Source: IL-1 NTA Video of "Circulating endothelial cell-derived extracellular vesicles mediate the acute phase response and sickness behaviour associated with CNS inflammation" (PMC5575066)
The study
The authors inject the inflammatory cytokine IL-1β or saline into the striatum of adult male Wistar rats, or treat cultured rat brain endothelial cells (GP-8) with IL-1β. They isolate extracellular vesicles (EVs, membrane-enclosed particles) from plasma or culture medium, measure them, and transfer them to untreated rats.

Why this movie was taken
It is a nanoparticle tracking analysis (NTA) recording of an IL-1β sample; companion movies are labelled PBS, supernatant and vehicle. The caption does not say whether the sample is from rat plasma or cell culture. Diluted particles in liquid are lit by a thin 405 nm laser beam (about 20 µm deep) in a NanoSight NS500, and a camera records the light they scatter. There is no fluorescent marker, and no cells are imaged. Single panel. Methods state 30 s captures and 30 frames per second; the exact timing of this file is not given. No scale bar or clock.

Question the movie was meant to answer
What particles are present in the sample, how many are there, and how do they move (software calculates size from Brownian movement)?

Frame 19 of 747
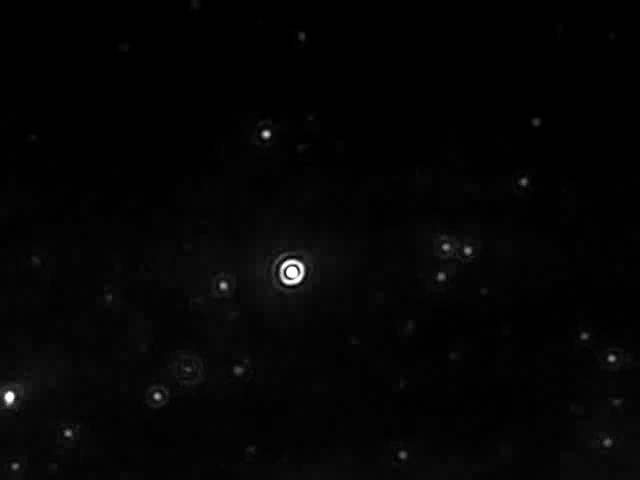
The suspension holds particles collected after cells met IL-1β, cut off from the cells that made them. In many cell types, vesicles form by budding from the plasma membrane (microvesicles) or by release from multivesicular endosomes (exosomes), and their membrane protects protein and RNA cargo that other cells can take up. IL-1β acts through its receptor to switch on NF-κB and MAP-kinase signalling; in other work, inflammatory activation of endothelium increases vesicle shedding. The study asks whether such vesicles carry a brain inflammatory signal to the rest of the body. Here they should only diffuse: water molecules jostle them, small ones move faster than large ones, and tracking turns that motion into size.

The sample is now a sparse, mixed population. A few dozen separate particles are detectable, most of them faint, with one scattering far more light than the rest and a second strong one at the field's edge. Because scattering climbs steeply with diameter, the brightest is probably a large vesicle or an aggregate, though its rings are diffraction and do not outline a membrane. Three particles lie close together but remain resolved, so clumping is not shown. Scatter cannot separate vesicles from lipoproteins or protein aggregates, and one frame cannot reveal motion or an IL-1β effect.

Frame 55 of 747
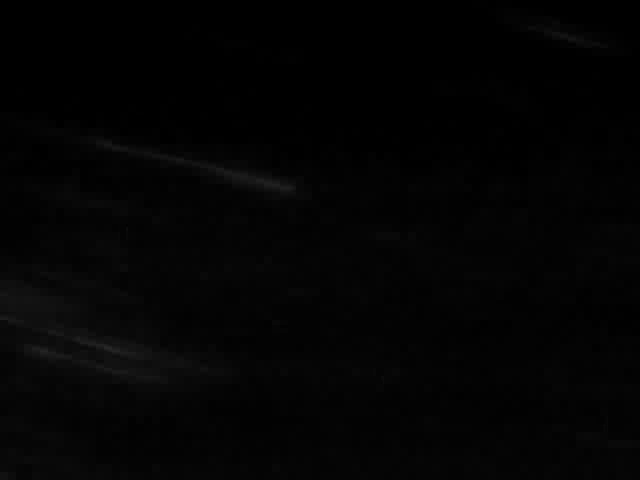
The particles first diffuse on a weak shared drift, then are abruptly swept along by bulk flow. While the field holds still enough to follow, each particle takes its own irregular path, yet most clear ones end displaced the same general way, which is a slow current beneath the thermal jostling. The brightest particle shifts only slightly, while fainter ones rearrange around it and brighten or fade, probably as they move in depth through the thin light sheet and focal plane. Two of the close trio nearly overlap and then move apart as newcomers gather loosely around them, supporting the earlier reading that it was not a clump. Other particles come near the brightest one, but proximity in projection does not show binding.

The flow then starts within two frames, and by the current frame the point-like particles have given way to a few faint, nearly parallel streaks. Such shared, fast motion means the liquid is carrying them, probably because the instrument is advancing fresh sample; vesicles cannot propel themselves. The dimming reflects light smeared along each path, not vesicle rupture or loss. My statement that they should only diffuse fails here, and this motion cannot be used for sizing.

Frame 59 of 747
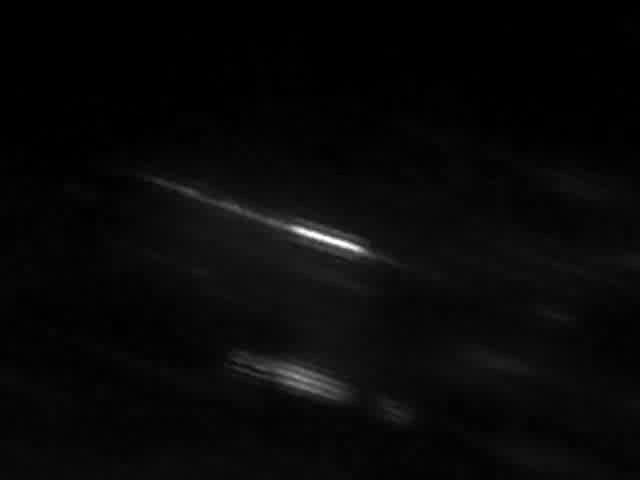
The liquid is still carrying the particles, but the flow has probably begun to slow. Just after the last note the field is almost empty, with only a few faint traces. Now several nearly parallel streaks appear, and the strongest are shorter and much brighter. A slower particle scatters more light onto each point of its path, so the recovery supports the earlier reading that dimming was smearing, not vesicle loss. The brightest streak joins a long faint stretch to a short intense one, as expected if one particle changed speed during the exposure, though drifting through the depth of the light sheet could do the same.

The banded streak nearby is probably the diffraction rings of one out-of-focus particle drawn out by flow, not a filament or chain of vesicles. These particles cannot be matched to earlier ones, so fresh sample may have arrived. Their shared direction still masks Brownian motion.

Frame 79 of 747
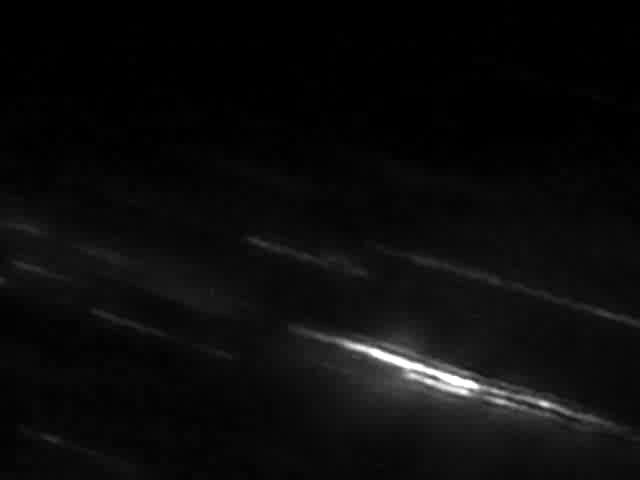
The liquid carries the particles in surges rather than coming steadily to rest, so my suggestion that the flow was slowing was premature. Streaks alternate between faint and bright through the interval. Then, briefly, the particles nearly stall, and about a dozen compact traces appear, most of the clear ones drawing the same small hook. Bright and faint particles turn together, whereas Brownian motion would give each its own path, with small particles wandering farthest. The shared hook therefore records a push on the whole sample, probably a pump pulse or pressure rebound, though a jolt to the stage could look the same.

Now long parallel streaks are back, so transport has resumed. The strongest is probably a large vesicle or aggregate; the thin lines beside it fit smeared diffraction rings, although a second particle travelling alongside is possible. The brief stall shows that particles are still plentiful when movement slows, supporting smearing rather than vesicle loss.

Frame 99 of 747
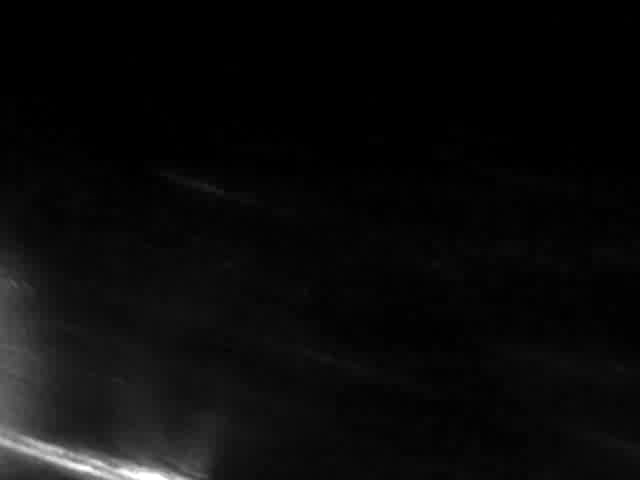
The flow is still carrying the suspension along, and it now brings through objects far outside the vesicle range. Early in the interval a first giant scatterer drives a broad saturated streak and glow along one edge, gone by the next clear view. Midway a second, several times larger in saturated area, floods much of the field with scattered light, with a short curved trace at its edge that suggests another momentary stall and turn of the flow. It too is gone almost at once, so flow probably carried both out. Scattering rises so steeply with size that these are more likely large aggregates, cell debris or air bubbles than single small vesicles. Plasma could supply lipid or protein aggregates and culture medium cell debris, but scatter alone cannot tell these apart.

Now another intense streak crosses the field's edge with its own glow. Matching these objects to one another is unsafe, because at this speed particles cross the field within a few exposures. Such giants hide dim vesicles nearby, so the faint remaining streaks do not show that vesicles are scarce. Nor can these objects be attributed to IL-1β without the control recordings.

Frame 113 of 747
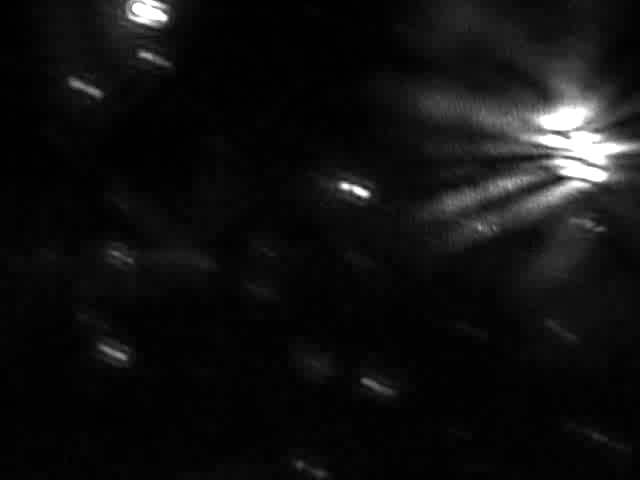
The flow carrying the particles is losing speed. Long, faint traces give way to compact, bright ones that shorten step by step to roughly half their length, and more than a dozen separate particles become detectable. This further supports smearing, rather than vesicle loss, as the cause of the empty fields. Bright and faint particles still draw traces of similar length and direction, so shared drift outweighs Brownian motion and sizing remains unsafe. Given the earlier surges, this may not be a final settling.

The slower flow also brings in another giant scatterer, absent from that spot moments before. Its several saturated lobes are drawn out along the flow like its neighbours, so it is probably being carried too. The lobes and radiating beams suggest a large, irregular body such as aggregated material or debris, although a bubble or several close particles could look similar. The beams are scattered light, not projections or released vesicles, and nothing here ties the object to IL-1β.

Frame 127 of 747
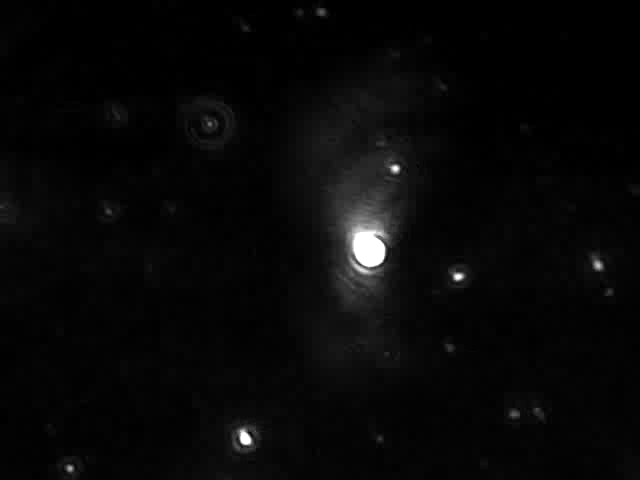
The flow slows sharply and turns as it does so, and the particles are now compact points again, though they have not stopped. The slant of the traces reverses partway through, and the giant scatterer changes course with them before leaving the field. That confirms it was being carried and supports the surge reading. About two dozen particles are then detectable, yet the three brightest trackable ones still drift the same way with nearly constant spacing. Residual drift therefore still outweighs Brownian motion, and sizing remains unsafe without correcting for it.

As they drift, one particle brightens to saturation while a nearby one dims. Opposite changes rule out a simple camera or laser setting change, and growth or vesicle fusion is unlikely on this timescale. Probably each moves through a different part of the thin light sheet or focal plane; an irregular body tumbling could also brighten. Their apparent brightness is thus an unreliable guide to size, and the earlier readings of bright particles as large should be held loosely.

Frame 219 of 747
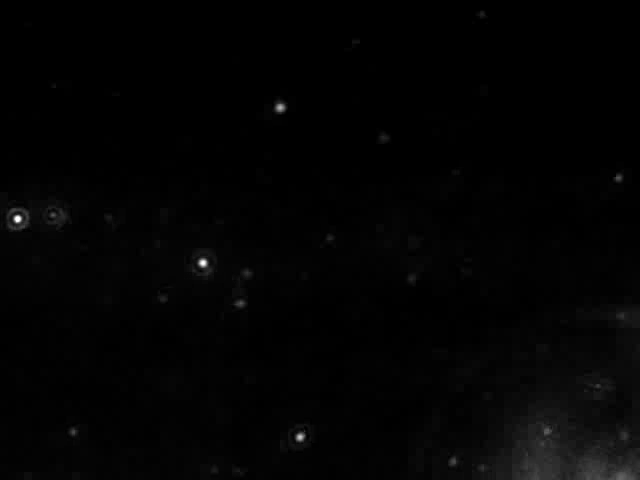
The flow decays to a slow, steady current, so Brownian motion shows through the drift although the liquid is not at rest. The saturated particle leaves its spot early on. A bright particle that can then be followed slows step by step, its late moves only a fraction of its first, and by the end the average drift per step is smaller than the random step, though it still wins over longer times. Its brightest neighbour drifts the same way but unevenly, and the distance between the two varies irregularly instead of staying nearly constant as in the last note. That is expected when water molecules jostle each particle separately. Sizing looks more feasible, provided the residual drift is subtracted.

Two particles whose rings overlap later separate and trade sharpness, so this encounter does not show binding or fusion; they are probably changing depth. The followed particle loses most of its early brightness, again making brightness a poor guide to size. At one corner a diffuse glow appears, fades, returns strongly and weakens, and a rounded rim around it moves into the field along the current. It is probably the out-of-focus disc of a giant scatterer being carried in, its light changing as it tumbles, and it may hide dim vesicles there.

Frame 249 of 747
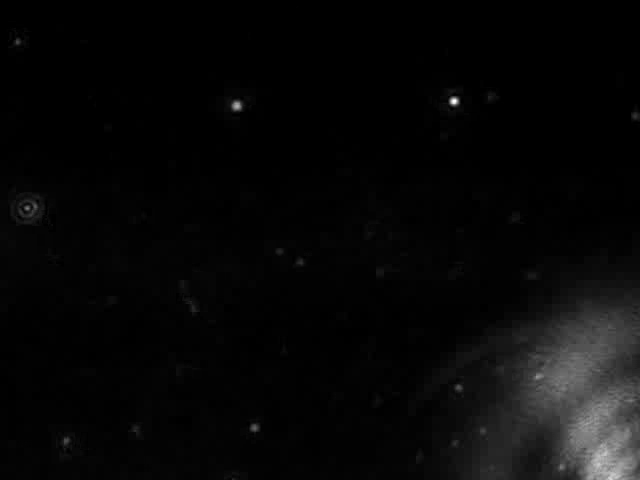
A slow residual current still carries the particles, with Brownian motion on top. One bright particle drifts steadily in one direction without slowing further. A second, first faint and then brighter, also drifts that way overall but at one point steps backward. A third, fading along the lower edge, backtracks too. Such unlike steps under a common drift fit independent thermal jostling, supporting sizing once drift is subtracted.

One of the pair with overlapping rings is lost at the field's edge while its partner remains, again arguing against binding. Several particles brighten and fade, and one bright central particle becomes too faint to follow with confidence, probably by changing depth rather than by rupture.

The corner glow flickers, ending broader and stronger than before. Its outer arc keeps the same curvature but advances the same way as the particles, so its source is not stuck to the chamber. It is probably the blurred disc of a large aggregate drifting with the current and tumbling, which would explain lobes that change much faster than the arc moves. Some particles stay visible through the glow, but weaker ones may be missed.

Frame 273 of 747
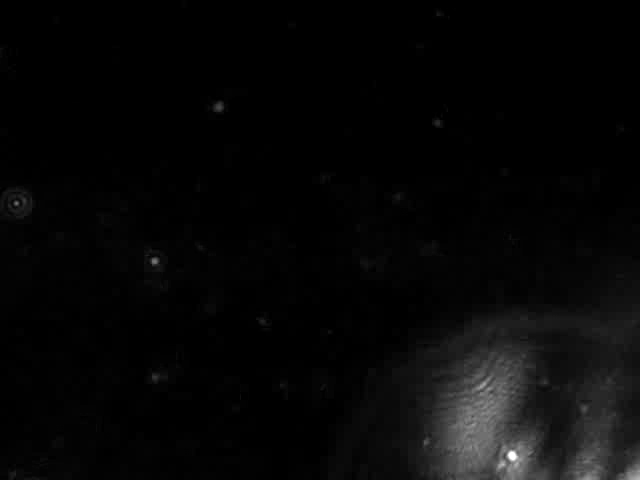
Brownian motion is now plain on top of a weak shared drift. One bright particle moves steadily along the current in small, even steps, while its bright neighbour first steps back, then joins the drift and wanders sideways. The ringed particle also reverses after following the current. A pump pulse would turn them together, so these unlike paths fit separate thermal jostling and again support sizing after drift subtraction. Many faint particles rearrange too much to follow, as expected of small vesicles, though some probably leave the light sheet.

That neighbour nearly vanishes, then reappears faintly along its course, so its fading was not rupture. Another particle drifts in through the corner glow and brightens to saturation.

The glow's lobes fade, shift and return within a few frames, while its outer arc moves on along the drift with unchanged curvature. This strengthens the reading of a large body carried slowly by the current and tumbling as it goes; an unchanged arc also argues against much movement in depth. Its fine ripples are probably interference, not membrane structure.

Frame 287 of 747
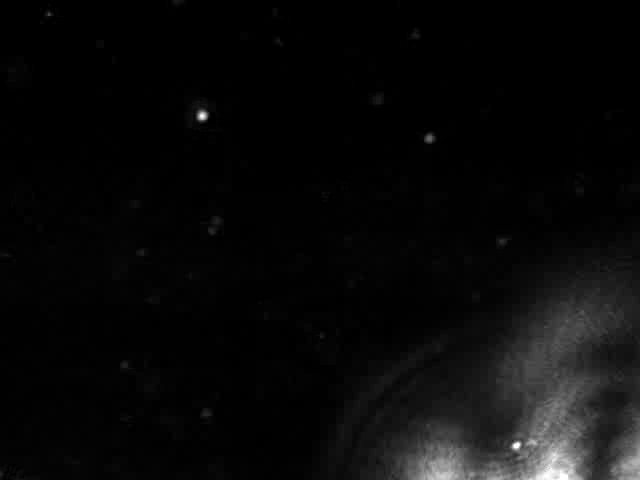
Brownian motion still rides on a weak shared drift, so the suspension remains usable for tracking. Several clear particles end displaced the same way, but by unequal routes: one moves almost steadily along the current, while two others first step against it and then turn back. The saturated particle near the glow also moves back and forth, with almost no net progress along the drift, though the glow hides it partway and its identity is less certain.

The steady mover flares, dims and brightens again as another bright particle fades almost away, again suggesting separate movements in depth. Two faint particles lie close together, which is not enough to show binding.

The giant scatterer's glow collapses, exposing several dim particles within it, then surges to saturation and hides them. A large irregular body has narrow scattering lobes, so slight rotation could probably do this. Its outer arc creeps only slightly in this short interval, about as far as the weak drift should take it, so a carried, tumbling body still fits better than one stuck to the chamber.

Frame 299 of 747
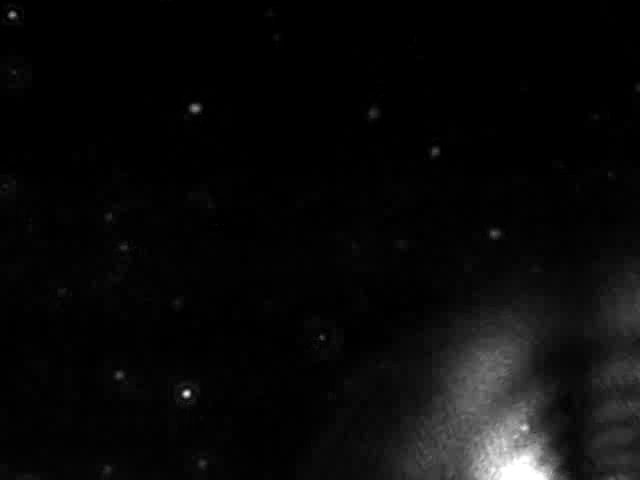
The suspension keeps drifting weakly, and Brownian motion now outweighs that drift for at least one particle. Most clear particles end slightly along the current, but by very unequal amounts. The one near the corner opposite the glow glides steadily to the field's edge, while a central particle makes almost no net progress. Another wanders back and forth and ends against the drift. Separate thermal jostling explains this best, though particles at different depths may also feel different flow speeds.

One formerly faint particle brightens to saturation and gains rings as the previous brightest one dims, again fitting movement in depth rather than growth or rupture. The close faint pair can no longer be followed, so binding remains unproven.

The giant scatterer's lobes rearrange within a few frames. Its arc strengthens, then nearly vanishes, while advancing about as far as the average particle and keeping its curvature. That favours a large body rotating while the current carries it slowly; a shift in depth should have changed the size of its blurred disc.

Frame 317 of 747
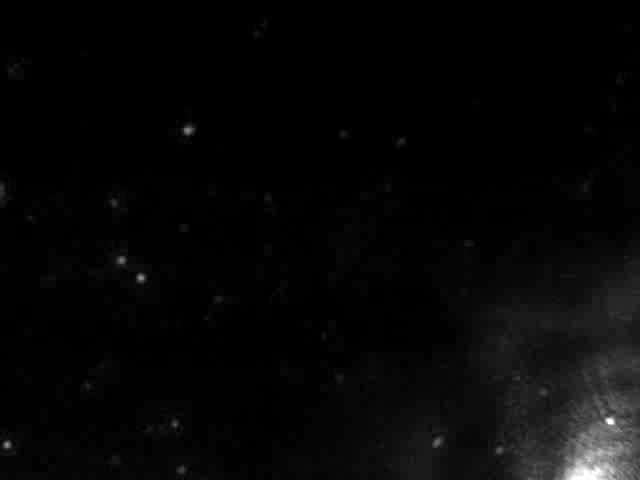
The suspension still diffuses on a weak shared drift, so it remains usable for tracking. Three of the clearer particles, one lost from view partway, end well along the current by similar amounts. The brightest one outside the glow barely advances along the current but moves sideways, in uneven steps. The ringed particle goes sideways, then along the current, then steps partly back, as independent jostling would produce.

The ringed particle also loses most of its light, while two side-by-side particles become bright only in the last few frames, probably by moving in depth within the light sheet. Their sudden pairing is not evidence of binding.

The giant scatterer dims, exposing faint particles within its glow, and its brightest lobe swings both with and against the drift. Its arc returns slightly farther along the current, then a segment farther round lights up, probably part of the same rim. Lobes that swing both ways on a rim that only creeps forward point to a body rotating while it is carried. The glow ends more confined to the corner, hiding fewer particles for now.

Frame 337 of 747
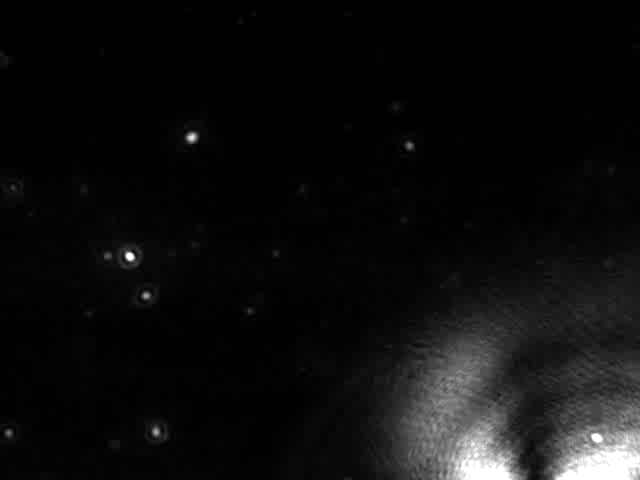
Brownian motion now dominates over the drift, because the clear particles no longer share a direction. One bright particle shifts sideways to the earlier current, then steps partly back. Another goes back and forth with little net progress, and the bright one inside the glow heads off on a different course. A little current may remain, but these unlike paths suit sizing better than any stretch since the flow stopped.

Of the side-by-side pair, only one is clear a few frames later. It, or a replacement, brightens to saturation while a dim companion nearly overlaps it, then stands off to about twice that spacing without leaving. They stay two resolved particles, so fusion is not shown; the changing gap argues against a rigid join, but the encounter is too short to exclude a loose one. Other particles gain rings and lose light again, probably by moving in depth.

The giant scatterer's glow dims midway, then surges broader than before, hiding a previously clear particle. Two lobes and a dark gap recur while the rim creeps only slightly, now that the current is weak, so the body is probably rotating, though two adjacent scatterers could interfere similarly.

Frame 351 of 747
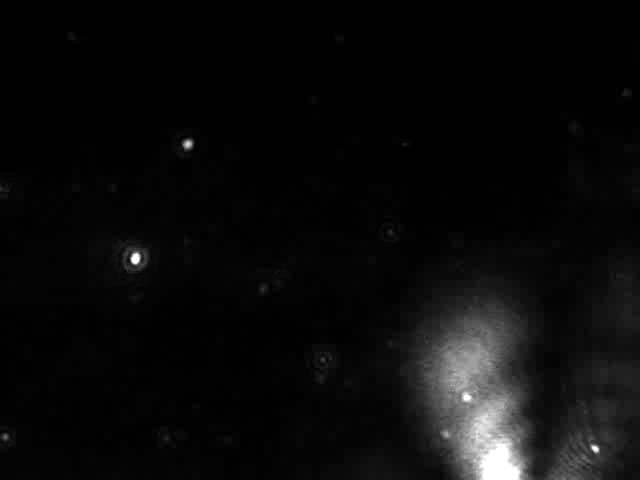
Brownian motion still dominates, and the shared drift is now hard to detect. Over the interval, the two brightest particles outside the glow each wander in small, irregular steps and end almost where they began, as does one bright particle inside the glow. Two faint particles take different paths and finish close together. This is what thermal jostling predicts, and it suits sizing.

The dim companion closes on the brightest particle, stays beside it while shifting partway round it, then can no longer be resolved separately. A loosely attached, tumbling pair is possible if this is the same companion throughout, though chance overlap of two particles at different depths explains it as well. Fusion is not shown.

Several other particles fade almost away, probably by leaving the light sheet. The giant scatterer's lobes narrow, dim and brighten again while its rim stays in the corner, exposing two particles within its glow. That still favours a rotating body.

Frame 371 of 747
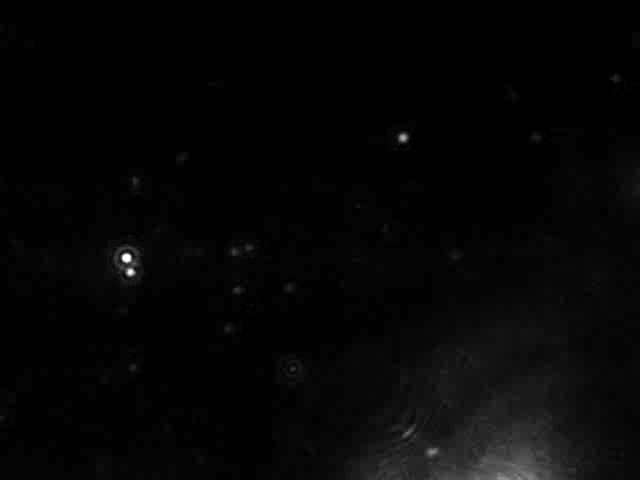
Brownian motion still dominates, with at most a weak current along the earlier direction, and two particles stay close enough to raise the question of linkage. The brightest particle's companion reappears, passes from its side to below it, and brightens, the spacing changing irregularly as it goes. Late in the interval the images merge during one sideways jump and then separate again. Staying so near for this long would be somewhat unusual for free neighbours, but their individual steps do not otherwise go together: the companion moves relative to its partner about as much as two independent particles would. Chance proximity at slightly different depths is therefore at least as likely as a loose tether. Small vesicles in direct contact should blur into one spot, so a linked pair would need to be large or tethered, and tracking might then misjudge its count or size. Fusion is not supported, as both remain distinct.

The other bright particle fades, a ringed one flares then dims, and several faint ones become clear, probably by moving in depth.

The giant scatterer dims, surges and dims again, its lobes rearranging as its rim creeps on, consistent with rotation. Particles within its glow end as elongated or curved marks, probably from interference or motion rather than membrane deformation.

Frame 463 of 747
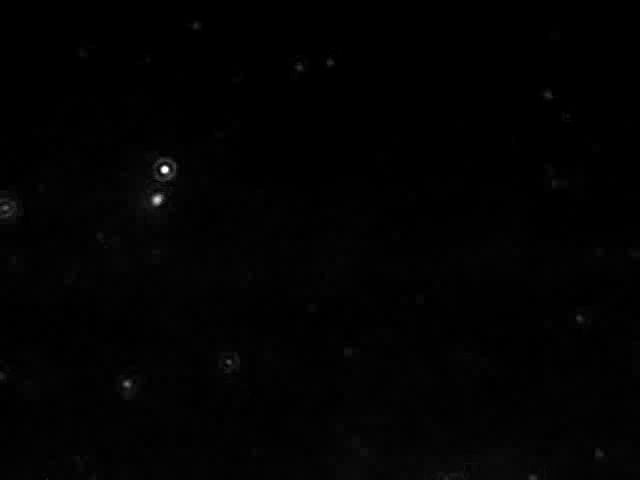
Brownian motion still dominates at short times, but a weak average drift along the earlier current persists, and particles keep wandering in and out of the illuminated depth. The suspected linked pair drifts apart: the companion dims, its spacing from the bright partner grows to more than any seen before, and then both fade to faint spots. That argues against a firm join, though two faint particles stay in the same neighbourhood for a while. The bright pair now visible is probably not the same one. It emerged some distance away, and its spacing shrinks by about half, recovers, then varies again. Those two are therefore not rigidly joined; they brighten together at first and then vary separately.

The ringed particle almost disappears, flares with strong rings, then dims again while moving mostly along the old current. Following it through this cycle supports depth changes or tumbling over rupture. Both members of the bright pair also shift partly that way and sideways, by similar amounts, so a slow common current is the simplest explanation.

The giant scatterer's glow dims, surges once more with its rim farther along the current, then collapses and has not recovered in its corner; a weak glow appears temporarily at the adjacent edge. It probably left the beam or turned its strong lobes away, and faint particles there are less masked.

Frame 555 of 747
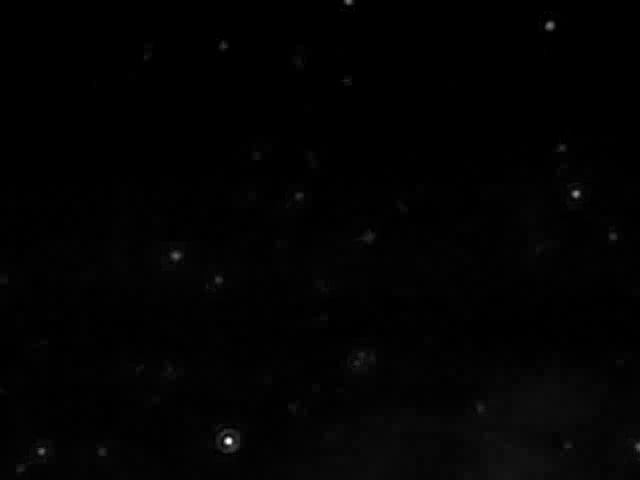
Brownian motion continues on a weak shared drift whose direction has swung roughly sideways to the earlier current. From the nearby bright pair, one member follows an uneven course along this new direction for the whole interval. The ringed particle and others near the opposite side shift the same way during the first half, after which the common motion weakens. A pump still running would be expected to keep its direction, so slow convection or settling of pressure in the chamber is more likely, though the movie cannot identify the cause. The other pair member fades and heads, as far as it can be followed, the opposite way, widening their gap. That fits independent jostling and strengthens the case that the two were never linked.

The followed pair member dims and returns to near saturation twice, then dims again. It barely moves between one dim and bright state, ruling out rupture and arguing for movement in depth or tumbling of an irregular aggregate. The ringed particle flares, dims and can then no longer be followed; a bright ringed one farther along the drift may be the same.

A broad, faint glow ends near the edge where one appeared before. The giant scatterer may be returning, but faint particles remain visible through it.

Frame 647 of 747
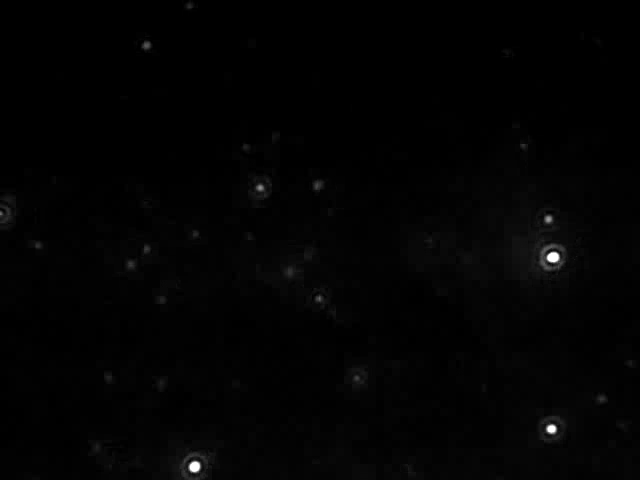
Brownian motion still sits on a weak drift, and several large or strongly scattering particles now lie within the lit depth. The ringed particle wanders back and forth but ends modestly displaced the same way as another clear particle across the field. A newcomer entering from the edge moves farther in that direction while brightening to saturation. Such unequal travel suggests a small current plus independent jostling.

The newcomer closes on a dimmer neighbour that follows a different path, so nothing shows attachment. Another particle, near the edge where the glow had been, alternates twice between bright and dim with little net movement, then recovers. That repeat argues against rupture and fits bobbing through the light sheet or tumbling of an irregular body. A faint particle elsewhere likewise flares almost in place before drifting out of view.

The giant scatterer's glow concentrates, weakens, spreads with ripples, then disappears. It probably left the beam or rotated, so it no longer masks faint particles there. None of this brightening shows vesicle growth or an IL-1β effect.

